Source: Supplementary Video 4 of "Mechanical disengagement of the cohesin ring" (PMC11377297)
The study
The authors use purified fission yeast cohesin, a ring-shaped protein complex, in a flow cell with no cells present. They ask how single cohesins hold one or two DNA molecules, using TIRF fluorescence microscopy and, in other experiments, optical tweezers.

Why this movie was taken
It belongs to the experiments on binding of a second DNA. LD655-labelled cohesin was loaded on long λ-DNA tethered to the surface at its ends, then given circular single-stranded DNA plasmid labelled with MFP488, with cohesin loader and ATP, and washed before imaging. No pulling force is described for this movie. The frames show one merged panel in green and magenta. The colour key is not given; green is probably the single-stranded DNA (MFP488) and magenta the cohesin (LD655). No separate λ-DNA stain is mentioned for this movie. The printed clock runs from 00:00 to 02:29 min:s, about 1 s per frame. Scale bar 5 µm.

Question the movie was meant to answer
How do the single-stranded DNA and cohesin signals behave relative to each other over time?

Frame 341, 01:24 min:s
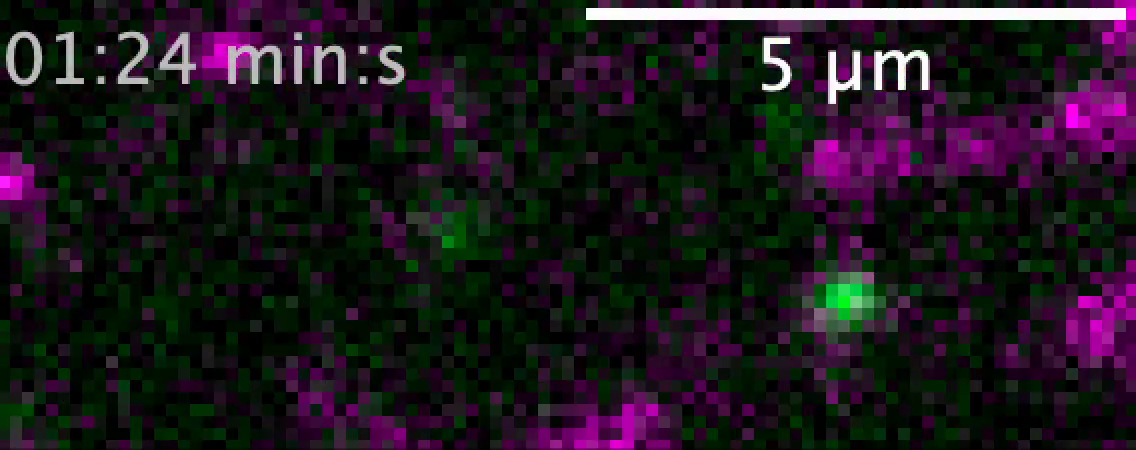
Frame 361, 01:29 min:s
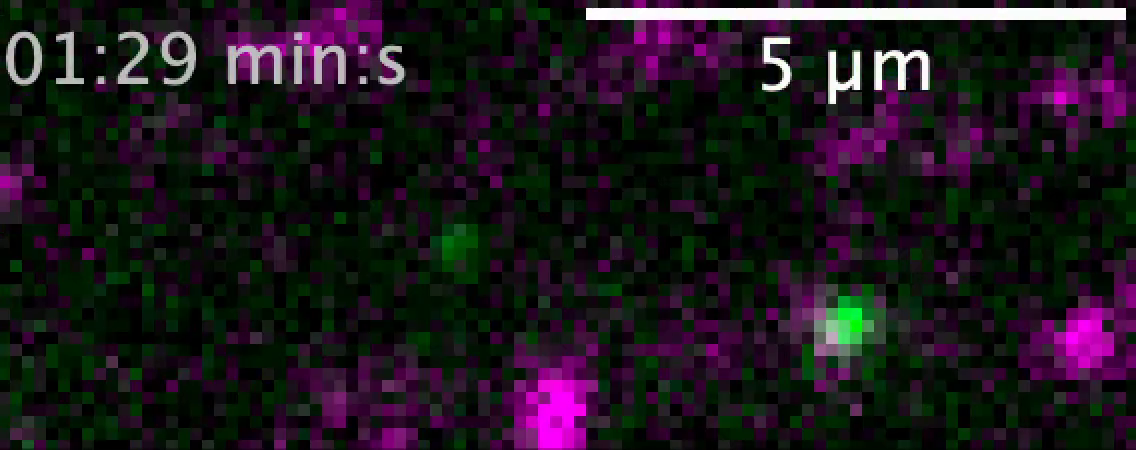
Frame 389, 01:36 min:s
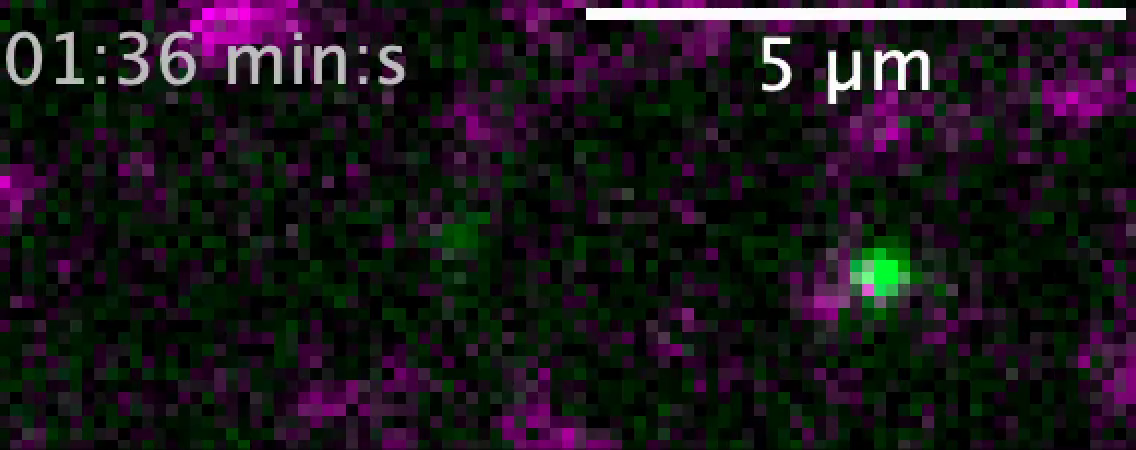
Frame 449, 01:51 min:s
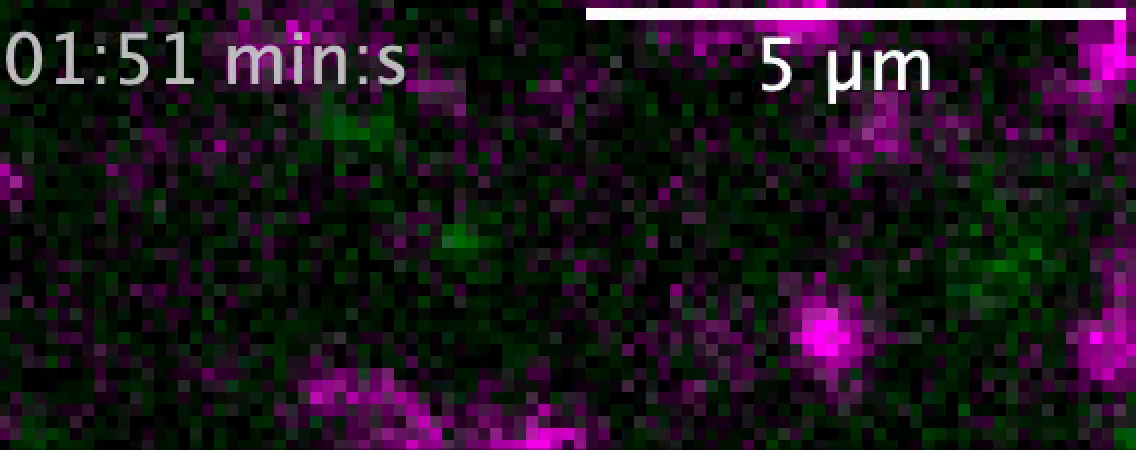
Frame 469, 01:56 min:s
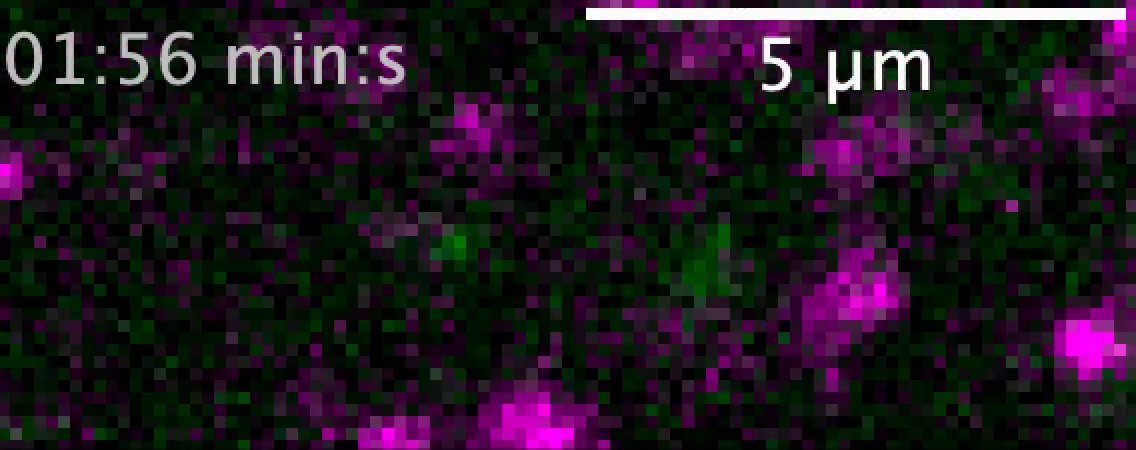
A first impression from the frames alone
The circle's exit looks like pull and recoil: it moves off opposite to its earlier large excursions, cohesin briefly stretches after it, then snaps back. Seen: the circle overlaps cohesin at 01:42. By 01:46 the circle is gone and cohesin is a compact bright spot at the same site. My notes on the intervening frames record the circle about 0.5 µm away from the arch at 01:44, and cohesin stretched about 0.35 µm the same way at 01:45. The earlier large excursions (00:59-01:03, 01:33-01:36) went toward the arch side. Inference: the circle stayed mechanically coupled to cohesin or λ-DNA until the linkage gave way, then the tether relaxed. That would make this a rupture under a small load (residual flow, or the circle catching on the surface) rather than purely thermal release. Bleaching during a swing is the main alternative. This is a single event.

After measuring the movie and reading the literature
DNA circle's exit: pull and recoil not shown
A DNA circle swings about half a micrometre from the cohesin holding it just before it disappears, and cohesin shifts the same way and back, but one or two similar cohesin shifts occur elsewhere in the movie, one with no circle attached, so a pull and recoil is not shown.

First, what is missing: this is one loss event in one movie (1 of 1). Whether cohesin shifts at other losses, whether flow was present, and whether loss depends on laser power cannot be tested here. One test also goes against my reading: a cohesin displacement this large along the exit direction occurs in only 3-6 of 141 other three-image windows, 2-4%. It was chosen after seeing the event.

Seen: the circle overlaps cohesin at 1:43, lies 0.52 µm away, down and left, at 1:44, is a faint streak at 1:45, and is gone at 1:46. At 1:45 cohesin is 0.33 µm below its local baseline, its lowest position in the movie, and moves back 0.25 µm in the next image. Static features do not move. So the displacement and return are real. The stretch is not special: it ranks 24-38 of 150 and points 40-60 degrees away from the circle.

The pull-and-recoil reading is not supported by this. A similar out-and-back shift occurs at t=134, long after the circle left, and at t=87 with the circle retained under two of three baselines. Of 9 earlier images with the circle at least 0.45 µm away, cohesin shifted at least 0.3 µm toward it in only one. The circle itself reached 0.78 µm from cohesin at t=64, dimmed, and returned, although its exit was the farthest from its own mean position.

By inference from the site's fluctuations, the cohesin shift costs about 2 kT and 0.04-0.06 pN, far below the roughly 16 pN measured for pulled ruptures. In Video 5 such a rupture gives a several-micrometre retraction. A tiny load cannot be told from thermal motion here.

Some evidence favours a brief drag: cohesin follows the circle weakly before loss (0.09 ± 0.02 µm, 36 images), large shifts are fewer after loss (7% against 25% of windows), and the circle lingers nearby for about a second. I give drag about 20% and spontaneous release with no demonstrated load about 65%. Bleaching fits poorly, with about 60 dyes expected per circle (arithmetic) and 25% prior fading.

The paper reports spontaneous dissociation (n = 4); its one printed kymograph shows no obvious cohesin jump. The nearest outside paper, PMC5786502, reports labile ssDNA capture in bulk. Only an unproven detail of one exit is left as new, and I score it low.

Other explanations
1. Circle briefly drags cohesin or λ-DNA and then releases, with recoil (about 20%; as load-driven rupture by flow or surface catching, about 5% of that). For: directed coincidence 2-4%; weak coupling before loss (mean projection 0.09 ± 0.02 µm, n=36 images; y correlation 0.45 at lag 0, 0.40 at lag 1); circle stays near for about 1 s, whereas free diffusion would give about 2-4 µm (assumed radius). Against: similar out-and-back with no circle, misaligned elongation, sub-0.1 pN scale. Flow: 9 linked free-spot pairs, mean (-0.14, +0.14) ± about 0.14 µm/s. That mean points down-left like the exit but is within error of zero, so weak flow is not excluded.
2. Still tethered, then bleached or out of the TIRF field (about 8%). For: dimming from t=101; strong reversible dimming at t=62-65. Against: no return in 44 s. Bleaching fits poorly: about 60 dyes by labelling ratio (arithmetic) and only about 25% fading over the preceding 80-100 s. Laser-power test not available.
3. A different free circle at t=104-105 (about 7%). 40 free-spot detections in 150 images over 24 µm2; brightest 81 against 67 for the exit spot.
4. Stage drift or jolt: not seen.

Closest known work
PMC11377297 (source, opened): same event, spontaneous ssDNA release, n = 4; no trajectory or recoil analysis found.
PMC5786502 (opened): same fission yeast cohesin, second-ssDNA capture labile and declining in bulk; no single-molecule motion. Nearest outside paper.
PMC6881171 (opened): cohesin dsDNA bridges, reversible ones broken at 5-40 pN; pulled, not spontaneous.
PMC10842940 (opened): condensin and MFP488 plasmid co-diffusing on λ-DNA, loss after enzyme cleavage; other complex, dsDNA.
PMC10319895 (search abstract only): thermal cohesin bending, about 32 nm, ten times smaller than here.
Left as new: only the unproven exit path and coincident cohesin shift of one molecule.

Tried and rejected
Against my reading: directed coincidence test 2-4%; fewer large any-direction shifts after loss than before, 7% against 25%; exit is the circle's farthest displacement from its mean; largest brightness change at loss; free-spot drift, not significant, points like the exit.
Checked and set aside: stage jolt, repeated frames, tracker width, elongation, simple crosstalk (r=0.08 before loss).
Tests needed but not possible here: many loss events with the same tracking, raw channels, known flow, 488 nm power series.
Visible-case control: pulled rupture in Video 5 gives a several-micrometre λ-DNA retraction between frames 440 and 442, so recoil is visible when load is large; this is a far larger load and different stain, so it does not test small loads.
Literature searches for recoil at release found no match.

